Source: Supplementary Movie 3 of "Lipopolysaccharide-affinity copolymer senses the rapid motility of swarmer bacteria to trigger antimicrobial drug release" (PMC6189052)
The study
The authors make mesoporous silica particles (average diameter about 264 nm) covered by a positively charged copolymer held on electrostatically. The copolymer carries a peptide designed to bind lipopolysaccharide of Gram-negative bacteria. They place the particles on agar and test how the coating behaves when swarming bacteria reach it, using Gram-negative Proteus mirabilis and Gram-positive Bacillus subtilis.

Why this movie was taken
It is the B. subtilis case with a single-layered swarm; a companion movie shows a multi-layered one. Wild-type-collection strain ATCC 6051 swarms on 0.5% LB agar, about 3 h after inoculation near the particles. The particles carry no drug. The copolymer is labelled with the red dye Atto 647N; the bacteria are not labelled. One panel, wide-field microscope, 20x air objective. White light for the first 3 s shows the bacteria; then 633 nm laser light shows the dye-labelled copolymer as bright signal. Camera rate 30 frames per second; field 120 x 120 µm (512 x 512 pixels). No clock or scale bar is printed.

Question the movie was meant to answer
How does the labelled copolymer on the particles behave over time within a single-layered B. subtilis swarm?

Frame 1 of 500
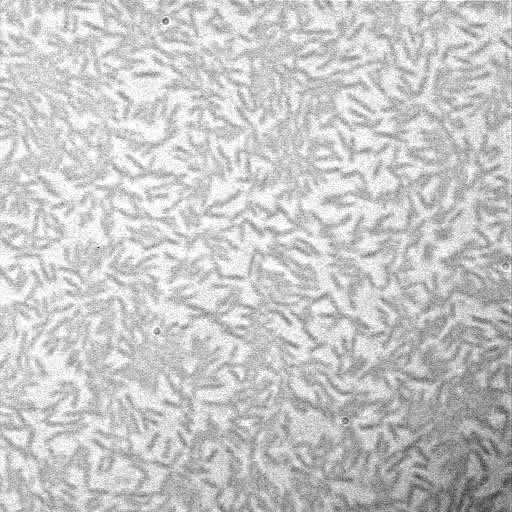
A Bacillus subtilis swarm has already spread over the agar where the particles were placed, so the test begins with bacteria and coated silica sharing one thin liquid film. The unlabelled rods, seen by transmitted light and mostly about 3 to 6 µm long, lie side by side in small aligned groups with cell-free gaps between them. That fits a crowded single layer rather than stacked cells, though some patches are too blurred to resolve individual rods, perhaps because cells there move during the exposure.

In swarms of this species, many rotating flagella per cell drive the rods, and secreted surfactin helps spread the film; one frame cannot show the motion. Neighbours normally align and move as short-lived rafts, stirring the fluid and jostling anything in it.

The positively charged copolymer is held on the silica only by electrostatic attraction, so a stronger anionic competitor or mechanical disturbance could strip it. B. subtilis lacks the lipopolysaccharide its peptide targets, but its wall teichoic acids are anionic and its swarm still exerts shear, so this case probes whether stripping needs that target. The copolymer is not yet visible. A few small ringed round bodies among the rods could be particles or clusters, which the Atto 647N signal should help settle.

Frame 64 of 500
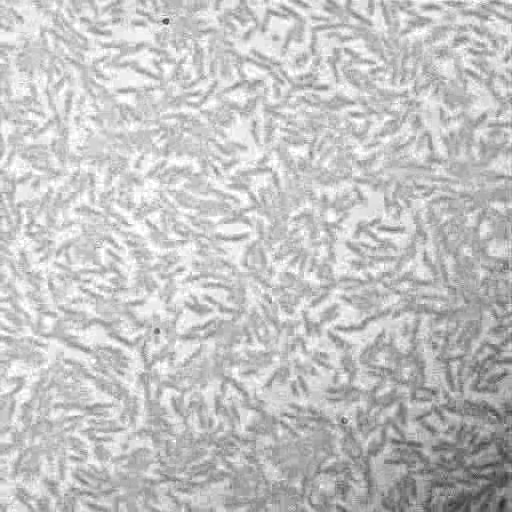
The swarm is vigorously motile: within about 2 s nearly all rods have redistributed, so the earlier aligned groups and cell-free gaps cannot be recognised, and new ones have formed elsewhere. Most of this turnover is complete after about a third of a second, too fast for growth or division, so it supports the flagella-driven, short-lived rafts proposed earlier. In a couple of patches roughly 10 µm across, some rods instead keep their places for about a second, as if locally jammed or stuck to something. Crowding looks similar and most rods remain individually resolvable, consistent with a layer that is still single.

The small ringed bodies stay exactly in place while rods sweep around them. If they are silica particles or clusters, adhesion to the agar, perhaps helped by the cationic coat, resists this stirring, so shear would act on fixed targets. Their contrast varies, perhaps as cells pass or focus shifts, but dirt in the optics remains possible. The copolymer is still invisible under white light, so nothing can yet be said about its retention.

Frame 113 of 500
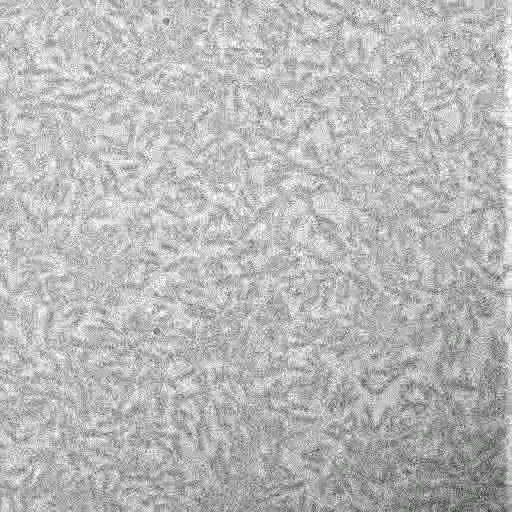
The swarm keeps stirring its film at the same pace: over about 1.6 s the rods again exchange neighbours and reopen cell-free gaps in new places. Crowding looks similar, and rods stayed individually resolvable until just before this frame, so the flagella-driven single layer appears to persist without piling up or jamming. The sudden blurring of the rods is probably the lamp dimming as illumination passes to the laser, so it should not be read as lysis, stacking or cells leaving.

Two of the small ringed bodies still hold their exact positions, while the third, whose contrast had already come and gone, cannot be made out in the noise. Holding still fits particles stuck to the agar but equally dirt in the optics, so their identity stays open. No Atto 647N signal is recognisable yet; whether the copolymer remains on the silica, has been stripped into the film or has bound to cells cannot be judged.

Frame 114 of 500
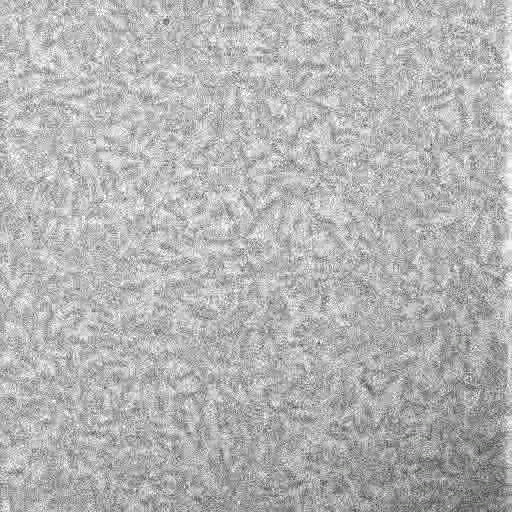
The swarm shows no resolvable change here, as expected over only about 33 ms. Where a pattern can still be made out, such as the V-shaped edge of rods around a cell-free gap, it carries over almost in place, so a local arrangement outlasts one frame although earlier ones were lost within about a third of a second. In other B. subtilis swarms, rods move at tens of µm per second, which would carry a cell only one or two µm in this time. The further loss of rod outlines fits the lamp continuing to fade, not cells lysing or stopping.

The two remaining ringed bodies stay where they were, one now barely above the noise, so they may still be agar-bound particles or dirt in the optics. The Atto 647N-labelled copolymer is not yet recognisable, so its retention on the silica remains untested.

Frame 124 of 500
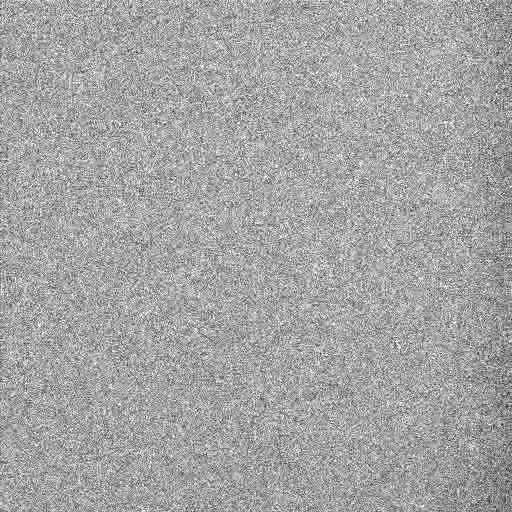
The swarm is now out of sight, so nothing can be said about its motion or layering. The unlabelled rods lost their outlines together across the whole field within about a quarter of a second, far too quickly and evenly for lysis or departure. This fits the loss of white light, and the cells are probably still stirring the film as before.

The copolymer does not yet show as discrete bright spots, including where the ringed bodies sat. Those bodies vanished with the lamp and remain unidentified. The faint background has changed its shading, with the side edge that was brightest now darkest, so laser light may be starting to contribute. A weak, diffuse glow could come from copolymer loose in the film, but agar autofluorescence or camera background would look the same. Because the laser may not yet be at full strength, the lack of spots is not evidence that the coating has been stripped from the silica.

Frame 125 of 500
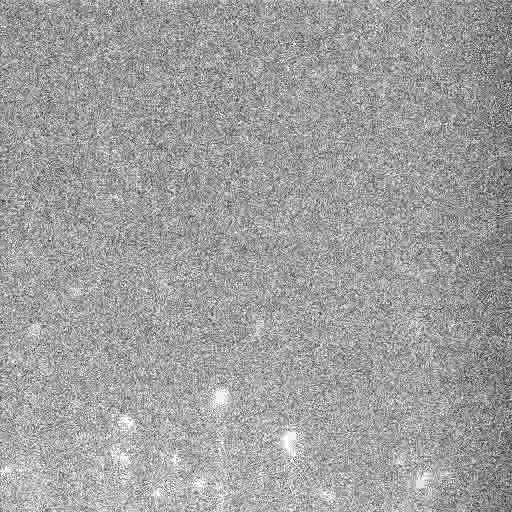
The labelled copolymer is now visible, and at least part of it is concentrated in discrete places rather than spread evenly through the film. About ten Atto 647N spots appear within one frame, about 33 ms, which fits the laser coming on rather than copolymer arriving or binding. The brightest are roughly 3 to 5 µm across, far wider than a 264 nm particle, so they are probably particle clusters, enlarged by defocus or glare. That fits copolymer still on silica, though detached aggregates or copolymer on cells could look similar. No rod outlines are lit, so heavy coating of cells is not evident, but weak binding would be lost in the noise.

Spots occupy only one side of the field, possibly because the laser came on partway through the camera readout, so the empty part need not lack particles. The faint shading there is unchanged from before the spots, so it is more likely camera background than the loose copolymer I considered earlier. Spot movement and retention over time cannot be judged yet.

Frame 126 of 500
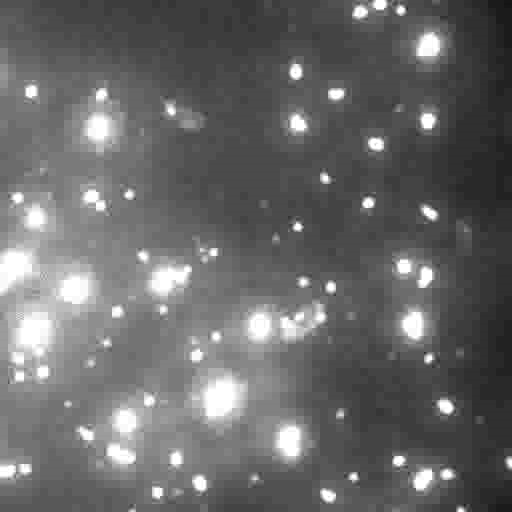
The labelled copolymer is mostly held in discrete deposits across the whole field, as expected if much of it is still on the silica after the swarm's arrival. More than sixty Atto 647N spots now show, including in the part that looked empty. This supports a laser that came on partway through the previous readout, rather than particles arriving within 33 ms. The spots already visible have stayed in place, but one frame is too short to show whether they are anchored against the stirring rods. The sites of the ringed bodies carry no spot, so those bodies were most likely dirt in the optics and not labelled particles.

Spots range from about 1 to 11 µm, half of them under 3 µm. The smallest could be single particles and the largest are probably clusters widened by saturation and glare, since no body that wide stood out among the rods in white light. Gradual dye loss from them would be hard to see. One irregular, curved group and a few faint elongated patches could be loose aggregates, copolymer on cells or objects blurred by motion. No general rod pattern is lit, which argues against heavy transfer to the swarm. The diffuse glow is strongest around the brightest clusters, so it is probably mainly out-of-focus light, though some free copolymer could contribute.

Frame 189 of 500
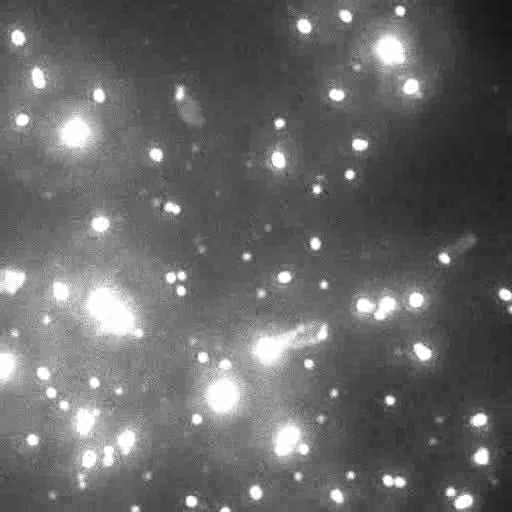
The swarm is still stirring its film, now shown by its cargo: over about 2 s most Atto 647N-labelled deposits have been shifted, many by several micrometres and in differing directions. That exceeds what diffusion should give clusters this size, and the mixed headings argue against simple drift, so unlit motile rods are probably pushing them. One large cluster travels about 13 µm, fastest early on, and ends up against a neighbour. A few deposits barely move and may be stuck to the agar. My earlier idea that shear acts mainly on fixed particles therefore looks wrong.

The copolymer largely travels with these compact deposits: they stay bright, show no visible trails, and the rod population does not light up. This suggests most coating survives the jostling, though saturation would hide partial loss. The curved group draws into a hollow, elongated body about 10 µm long, abutted by a bright cluster, and two fainter elongated patches pivot, each near a bright spot. These could be detached copolymer sheets or a few coated cells or debris, so limited transfer remains possible.

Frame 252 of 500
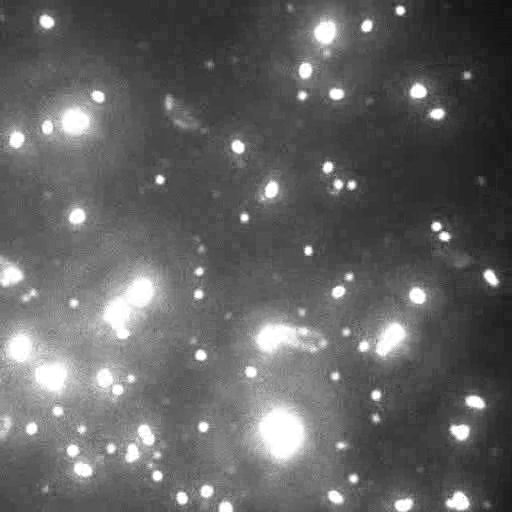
The swarm continues to push the labelled deposits about, bringing some together and pulling others apart. One of the largest clusters travels about 14 µm in 2 s, comes up against a nearly stationary neighbour and now merges with it into one glare. The large pair abutting earlier has drawn out into two distinguishable bodies, so such contacts are at least partly reversible. Several small deposits have not moved and are probably stuck to the agar.

Most deposits remain compact and bright, with no long trails and no general rod pattern lit, so the copolymer still appears largely held on the silica. There is one brief exception: early in the interval a line of faint beads about 10 µm long spans one faint patch and a passing bright deposit for about 0.3 s, then breaks up as the deposit moves off. It could be a short copolymer strand or small particles that happened to line up. The diffuse glow has not grown, which gives no sign of mass release, although bleaching or dilution could hide some.

The hollow, beaded-rim body tilts but stays beside its cluster, so it is unlikely to be a freely swimming coated cell; a copolymer sheet or coated debris fits better. The two fainter patches persist, but one has lost its bright neighbour or seen it dim, so minor transfer or detachment remains possible.

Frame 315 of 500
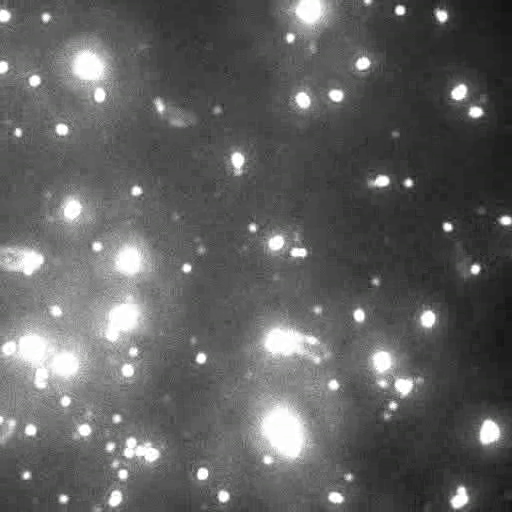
The swarm shoves its particle cargo in bursts: one large cluster sits almost still for about 1 s, then travels roughly 12 µm in the next second, passing a small deposit that stays put. Such stop-and-go motion fits passing rafts of unlit rods better than bulk drift, and deposits like the unmoved one are probably stuck to the agar.

Contacts form and break. The large abutting pair moves fully apart, and an elongated deposit splits in two within about 0.4 s, while two others join equally fast and then travel together. The huge merged cluster only becomes oval. These bodies are probably loosely held clumps, and the bright fragments each seem to carry labelled copolymer.

A second hollow-rimmed body, attached to a bright cluster, moves further into the field. This favours copolymer sheets or coated debris over single coated cells, though identity stays uncertain. One faint patch pivots beside a bright spot. No general rod pattern lights up and the glow has not grown, so most copolymer still appears retained, within the limits of saturation.

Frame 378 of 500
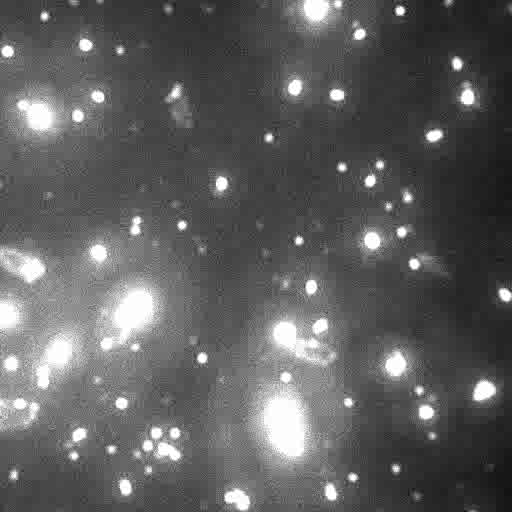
The swarm keeps working the particle cargo into and out of contact. The huge cluster that I described as merged opens into two clearly separate bodies within about 0.7 s and overlaps again by the end, so the earlier merging was reversible contact or overlapping glare, not fusion. Another large pair separates while two nearby clusters close up into one glare. One large cluster creeps for over 1 s, then jumps about 9 µm in a third of a second, again fitting shoves from passing unlit rafts. Several small deposits do not move and are probably stuck to the agar.

A faint patch swings from one side of its bright spot to the other while travelling about 14 µm with it, which suggests a flexible, tethered copolymer sheet or coated debris. The two wide hollow bodies also persist beside their clusters, and a third, with a similar beaded rim, comes further into view at the edge of the field. Some coating may therefore have loosened, but still no general rod pattern lights up and the diffuse glow has not clearly grown, so wholesale transfer of copolymer to the cells or film is not evident.

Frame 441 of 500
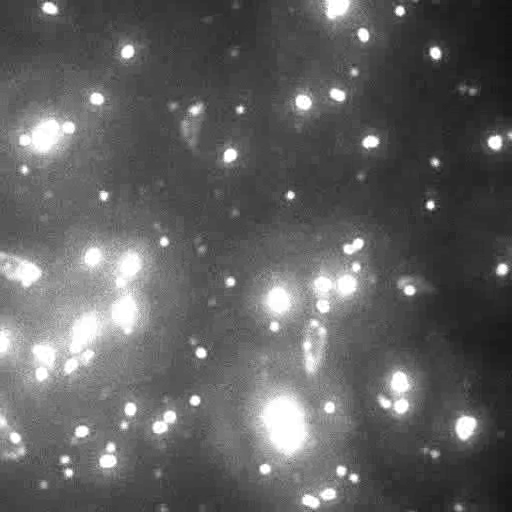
The swarm now pulls one of the hollow, beaded-rim bodies off its bright cluster. It holds for about 0.7 s, comes free within the next third of a second, then turns through roughly 80° in about 1.2 s, probably levered by unlit rods. Its lasting attachment was one of my reasons for doubting a single cell. That reason no longer holds, but at about 5 µm wide and 13 µm long it is much too broad for one B. subtilis rod. A copolymer sheet, debris carrying labelled particles or a small clump of coated cells fits better, and it keeps its outline and beads as it turns.

Elsewhere several clusters close into a chain, then the largest opens into two within about a third of a second, again indicating loose clumps. Another cluster travels about 12 µm, while the huge one and several small deposits barely move.

The faint patch bends around its moving spot, supporting a flexible tether. No rod pattern lights up and the glow stays around clusters, so some pieces can detach, but widespread copolymer stripping is still not evident, within saturation limits.

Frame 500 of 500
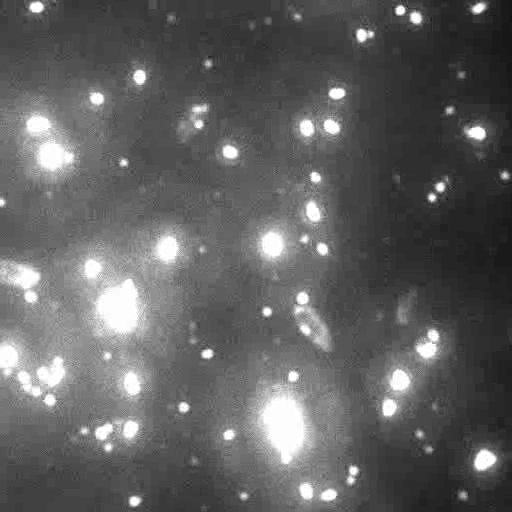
The B. subtilis swarm keeps regrouping the coated deposits without visibly stripping them. Over 2 s, probably shoved by unlit rods, one large cluster opens into two bodies about 8 µm apart, two others close into one glare, and a third travels about 13 µm before drifting partly back. The huge cluster and a few small deposits hardly move.

The faint patch I called flexibly tethered parts from its bright spot within about a third of a second, so that attachment was weak or mere contact. A large cluster then comes up against the patch for about a third of a second and leaves again, after which the patch turns and stays nearly in place. A small deposit meanwhile joins the other faint patch and stays with it. The freed hollow body turns again, keeping its outline and beads, more like a cohesive body than dissolving copolymer.

After about 12 s of laser light, no rod pattern has lit up and the glow has not grown. Most labelled copolymer therefore appears to stay with its deposits in this single-layered swarm, although saturation could hide partial loss and later release is untested.

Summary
In this *B. subtilis* swarm, closely packed motile rods share a thin film with coated silica and churn it, probably by flagellar propulsion. Under white light (0 to about 3.8 s, frames 1–114), individually resolvable rods suggest a single layer. Their local arrangements mostly turn over within about a third of a second, too fast for growth, except in a couple of slower patches. The lamp fades from about 3.6 s and the rods go out of sight.

From about 4.2 s (frame 126), Atto 647N shows the copolymer in more than sixty compact deposits. The smallest, about 1 µm, could be single particles; most are probably clusters widened by glare. Until 16.6 s, unlit rods probably shove them in bursts: some large ones travel 7–16 µm within 2 s, and clumps join and separate, while at least five deposits hold their places throughout. The static ringed bodies seen in white light carried no copolymer signal, so they were most likely optical dirt. Between about 12.6 and 14.7 s, a hollow body leaves its cluster, and a faint patch later parts from its spot.

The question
Most labelled copolymer appears to stay in compact deposits, presumably on the silica, for about 12.5 s of laser light while the swarm moves them. Frames 126, 315 and 500 show no lit rod population, long trails or growth of diffuse glow. The closest thing to a trail is a line of faint beads about 10 µm long, lasting about 0.3 s (frames 198–206). Fixed deposits stay bright under the moving swarm, so motion alone did not visibly strip them.

The study's *Proteus mirabilis* movie, taken with the same kind of labelling, shows what release looks like: bright strands tens of µm long drawn from deposits, and labelled streams swirling with the swarm. Nothing comparable appears here or in the frames viewed from the multi-layered *B. subtilis* movie. The contrast fits a need for the lipopolysaccharide target but does not prove it, because species, agar stiffness and, by the movie legends, the copolymer version differ between the *Proteus* movie and this one. Saturation could also hide gradual loss, the silica is unlabelled, rods cannot be seen during fluorescence, and contact before filming is unrecorded.

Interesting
First, hollow, bead-rimmed bodies keep their outlines while turning, and one about 13 by 5 µm detaches (frames 378–500). They could be cohesive copolymer sheets, coated debris or small clumps of coated cells; I am fairly sure they are not single rods. One lies close to a patch where rods had moved slowly in white light, which may be chance. Separate silica, membrane and DNA labels, with a cell-free control, would help.

Second, some deposits stay anchored while others nearby travel in bursts. Anchoring is clear; adhesion of the cationic coat to agar is a guess. Comparing coat charges, and tracking labelled rods and silica together with non-motile flagellar mutants, would test both adhesion and pushing.

Third, clusters join and separate within about a third to two-thirds of a second, suggesting that swarming remodels loose aggregates without visibly spreading copolymer to cells. I am moderately confident about reversible contact, less about negligible transfer. Unsaturated two-dye imaging over minutes, including teichoic-acid mutants and the same copolymer on *Proteus*, could measure exchange and reveal whether the anionic wall takes up any copolymer.

